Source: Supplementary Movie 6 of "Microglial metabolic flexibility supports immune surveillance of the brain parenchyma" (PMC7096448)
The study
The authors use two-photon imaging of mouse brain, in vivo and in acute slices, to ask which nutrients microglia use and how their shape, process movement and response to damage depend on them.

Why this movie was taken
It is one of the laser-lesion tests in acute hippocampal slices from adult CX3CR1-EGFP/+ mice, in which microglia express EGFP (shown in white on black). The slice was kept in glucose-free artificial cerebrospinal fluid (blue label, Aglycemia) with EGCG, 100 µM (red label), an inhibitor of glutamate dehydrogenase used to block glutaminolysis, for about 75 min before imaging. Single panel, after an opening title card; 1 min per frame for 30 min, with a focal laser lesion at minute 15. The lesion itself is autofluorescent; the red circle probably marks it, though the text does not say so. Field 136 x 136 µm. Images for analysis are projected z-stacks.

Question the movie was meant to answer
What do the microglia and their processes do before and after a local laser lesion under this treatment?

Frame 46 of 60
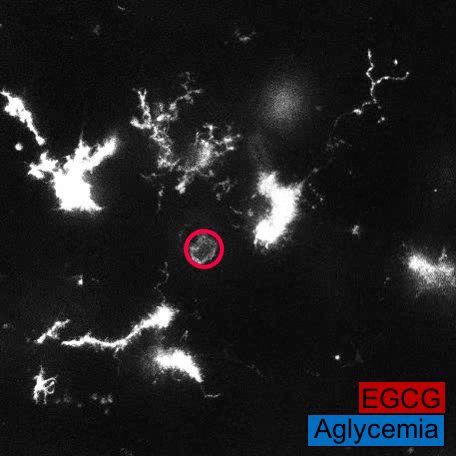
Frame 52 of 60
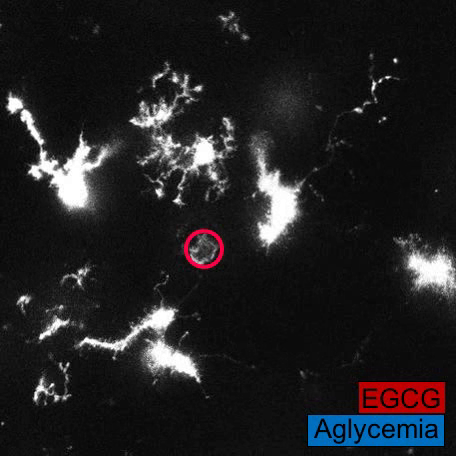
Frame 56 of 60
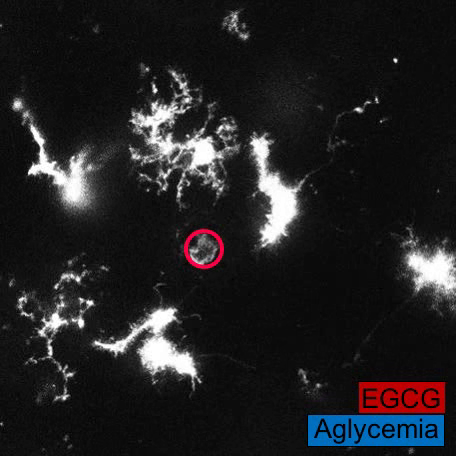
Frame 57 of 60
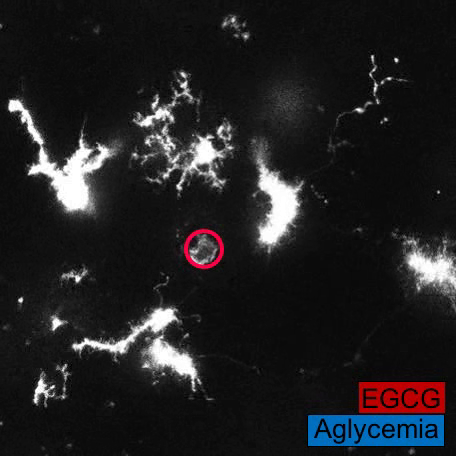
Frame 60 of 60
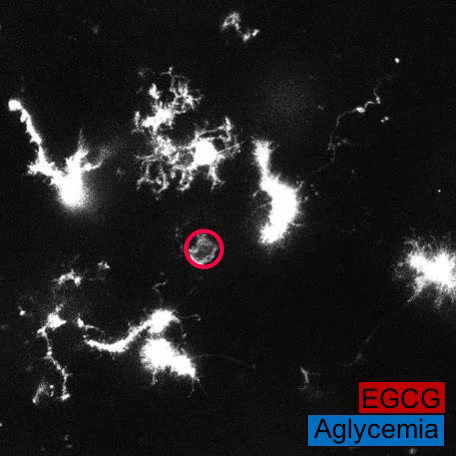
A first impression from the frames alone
An aborted wound approach: one process advances, spreads sideways, stops short and is later shorter. The frames show the leading process with a swollen tip (48-52). It flattens into a sideways bar about 8 µm from the scar (53-54), thins (56) and ends farther away at 57-60. A swollen tip moving inward is the usual look of a purine-guided process, so by inference early sensing may survive while sustained extension fails. That differs from cells that never detect the wound. The widening of the tip before stalling could mean lost direction, an obstacle or a decaying cue. Only one process shows this, and focus drifts.

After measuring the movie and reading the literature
A starved microglial branch nears, then leaves, wound
In one glucose-starved, EGCG-treated microglial cell, a branch comes closer to a laser wound and is later shorter, but focus drift, shrinkage on the far side too and a similar trip before the wound mean that this movie cannot show an aborted wound response.

Microglia normally send branches to a laser wound within minutes. In this slice, without glucose and with EGCG, they do not. The first reader saw one branch set out, spread sideways, stop short and withdraw, and proposed that sensing survives while extension fails.

The test that would settle this, following the branch through raw depth stacks, cannot be run. What follows concerns one process in one cell.

The sequence is visible. The tip moves from 17.6 to 12.6 µm from the lesion centre in frames 46-53 and lies at 17.9-19.0 µm in frames 57-60. The last part of the approach is the sideways bar and depends on threshold. Focus drifts: the cell's visible area climbs from 252 to 479 µm², drops at frame 57 and climbs again. Surroundings suggest that the image was then re-focused. In five overlapping, approximately depth-matched pairs the branch is shorter afterwards in all five, by 3.6-5.4 µm. The shortening is probably real; the advance has no depth-matched test.

Two controls in the same cell weaken a wound-specific reading. The far side also shrinks in all five pairs at threshold 70, and before the wound a swollen-tip branch travelled about 8 µm down and came part-way back. Two results go the other way. Proportionally, the wound side loses more in four of five pairs with one tie, although not at the strictest threshold. And the three lower tips recede together in none of ten pre-wound windows but in all five later pairs, though that step coincides with the focus jump.

Other movies give the expected contrast: both controls without EGCG advance and hold. With Torin-1, signal near the wound comes and goes, with depth unresolved.

The paper reports the failure to converge and counts only processes that reach the lesion. Its group curves for etomoxir and Torin-1 rise and then fall, which makes a short-lived response under energy block plausible; the EGCG curve is nearly flat. Continual extension and retraction is established in hippocampal slices, and response without arrival is reported for APOE4 microglia.

I favour residual surveillance through drifting focus (about 55%) over an abortive approach (about 25%) and a focus artefact (about 15%). The cause is untested. Raw stacks, many near-side and far-side tips, and an ATP sensor would decide.

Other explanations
1. Abortive purinergic approach (sensing kept, extension fails), about 25%. For: timing; approach of about 5 µm at threshold 70; near-side bias of loss; no joint recession before the lesion; mean intensity around the lesion rises then falls with etomoxir and slightly with Torin-1 (Figs. 8l, 9l). Against: one process; sideways late movement; far side shrinks too; similar swollen-tip trip before the lesion; Fig. 7l for EGCG itself is nearly flat without a clear fall; no ATP readout.
2. Focus artefact (tips leave the sampled depth), about 15%. For: most shortening falls in the single f56-57 step with the re-focus, and all three lower tips change at once. Against: in no frame f47-56 are all three tips that short; landmarks place f57-60 at depths seen in f51-56. Depth matching is only approximate.
3. Whole-cell deramification, about 5%. For: both sides shrink. Against: area is nearly regained by f60 (448 against 478 µm² at f55).
XY drift is rejected.

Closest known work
PMC7096448 (source; opened in passages and figures): same failure to converge; plots a transient mean rise under etomoxir and Torin-1, not a single-process withdrawal under EGCG.
PMC10929239 (APOE4; opened in passages): nearest outside paper. Processes respond to pipette ATP within a minute but APOE4 ones generally do not converge by 30 min. Differs: genotype, slower extension; no withdrawal in passages read.
PMC5783715 (THIK-1; opened in passages): hippocampal slice and laser damage; processes continually extend and retract in all directions, and surveillance is mechanistically separate from P2Y12-driven directed motility. Covers the ordinary reading. Differs: no starvation or EGCG.
PMC6513965 (opened in passages): tracks photodamage-directed advance; no withdrawal found.
PMC6916289 and PMC7769883: search openings only, not opened.
What is left as new: one EGCG process with an out-and-back course, cause untested.

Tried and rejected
My first claim that the far side loses at least as much as the wound side: true in absolute area in 3 of 5 pairs, but the near side loses proportionally more in 4 of 5 at threshold 70, so it was narrowed. XY drift: at most about 1 px. Re-focus as the whole cause: shortening survives approximate depth matching, not proved. Sector extents: too noisy upwards. Movie 7 as repeat: not depth-safe. Following one tip across the lesion: impossible, f45-46 changes the imaged depth. The 8-13 µm ring finds the response in Movie 4 (16 to 57%) and is at most 0.4% here; in Movie 3 it rises only late, 0 to 9%.

